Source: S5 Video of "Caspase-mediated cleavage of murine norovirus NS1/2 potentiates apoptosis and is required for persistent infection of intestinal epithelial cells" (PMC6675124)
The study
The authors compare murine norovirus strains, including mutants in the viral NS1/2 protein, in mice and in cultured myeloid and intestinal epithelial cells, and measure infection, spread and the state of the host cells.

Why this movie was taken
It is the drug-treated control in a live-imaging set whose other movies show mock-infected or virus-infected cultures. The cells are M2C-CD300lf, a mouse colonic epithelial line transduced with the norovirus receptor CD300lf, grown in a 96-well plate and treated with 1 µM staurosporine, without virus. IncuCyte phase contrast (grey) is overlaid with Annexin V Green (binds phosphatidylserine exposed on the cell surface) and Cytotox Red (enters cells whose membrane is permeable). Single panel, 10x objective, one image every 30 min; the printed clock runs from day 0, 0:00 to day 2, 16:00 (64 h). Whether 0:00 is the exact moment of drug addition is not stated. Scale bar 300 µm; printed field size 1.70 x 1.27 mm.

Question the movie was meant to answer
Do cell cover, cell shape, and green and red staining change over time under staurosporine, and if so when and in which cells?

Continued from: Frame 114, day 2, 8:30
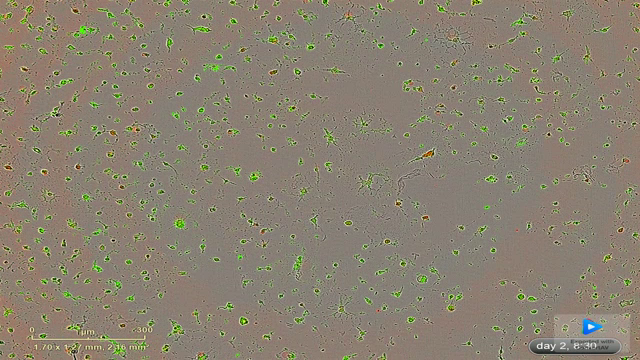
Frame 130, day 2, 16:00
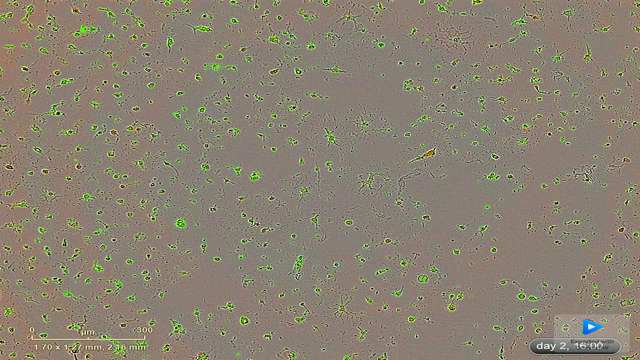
The system is at its endpoint: the epithelial sheet has become attached corpses, and over these seven and a half hours no cell respreads or extends a process. Rayed and tailed remnants stay anchored, so at least some adhesions, or membrane and matrix stuck to the plate, outlast the cells that made them.

Two bodies still change. In the dense half, the dark body in the branched web shrinks to a dense sphere between about 10:30 and 11:30 and its strands thin. This could be the final collapse of a cell that had stayed sealed, or passive failure of a corpse; dye uptake is too weak to decide. In mid-field, a compact, Cytotox-stained body at the foot of the pale, branched tract keeps its density until about 14:00, then pales and loses most of its Cytotox by 16:00. Its neighbour barely changes, so this is not a field-wide loss of dye. The shell probably gave way and released its contents, though partial detachment is possible.

Elsewhere Annexin V persists, and the tapered corpse keeps its Cytotox but starts to dim. Over 64 h, then, shape loss came first, followed by asynchronous lipid scrambling and rupture, with no visible recovery.

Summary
Staurosporine, a broad kinase inhibitor, first makes these mouse colonic epithelial cells lose their spread shape, probably through actin and adhesion failure. Membrane death follows cell by cell. At 0:00 the cells are flat and almost unstained. By 1:00 many have collapsed into branched, beaded bodies, and by 2:00 many of these are compact. The first clear death is one dense-half cell, flat at 1:30, with Annexin V at 2:00, reporting exposed phosphatidylserine, and Cytotox at 2:30; an earlier Annexin signal between retracted cells never led to rupture. Between 5:00 and 12:30 both signals spread through the culture, with delays from under 30 min to about two hours, while some unstained compact cells grow processes again. Some cells stay flat for over 12 h, and a few exclude both dyes into day 1. By day 1, 4:30 most are stained corpses; the central skeleton stains by 8:30, and a cell near the upper edge collapses only at 12:00 to 14:30. Cytotox fades in most corpses while Annexin V persists to day 2, 16:00. Apoptosis with secondary leakage fits, but caspases were not measured.

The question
Yes, all four features change, and the movie answers clearly for shape and staining order in many cells. Cover falls from a spread layer (0:00) to scattered collapsed bodies within hours (5:30), without recovery. Staining lags: scattered cells are Annexin V-positive at 5:30, many carry one or both dyes at 10:30, and most carry both by day 1, 4:30. The stained area peaks near 13:30 for Annexin V and near day 1, 4:30 for Cytotox. Day 2, 16:00 shows mainly Annexin V. Both halves of the field are affected, and late-spreading cells often die last. The mock-infected culture of the same set (S4) instead stays spread and grows to confluence with only scattered dye-positive bodies, so the collapse and mass death belong to the drug-treated well. The answer is partial for mechanism and exact timing: the dosing time is unstated, 30-min sampling misses fast transitions, and single cells were not counted.

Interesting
1. Collapse and death are separable. The central skeleton formed by about 15:00 but stained only around day 1, 8:30, whereas other cells went from flat to leaky within one or two hours. I am confident of the delay, but not of its cause; mitochondrial commitment may differ between cells. Test with live caspase-3 and mitochondrial-potential reporters, with and without a caspase inhibitor.

2. Some unstained compact cells became branched again from about 7:00, one grew arms between 8:00 and 9:00, and one lengthened its processes by 11:30. This could be microtubule-driven, neurite-like outgrowth in living cells. I am confident of the regrowth, but the mechanism is a guess. Test with labelled tubulin and actin, adding nocodazole after collapse.

3. Cytotox fades while Annexin V remains, so late Cytotox counts alone would underestimate death. I am confident of the fading. In several starbursts the Cytotox patch first swelled past the body, which favours DNA loosening and loss, but bleaching remains possible. The central skeleton stained late and still holds Cytotox at day 2, 16:00, which fits time since rupture but does not exclude bleaching. Test by re-adding dye late, varying light exposure and inhibiting nucleases.

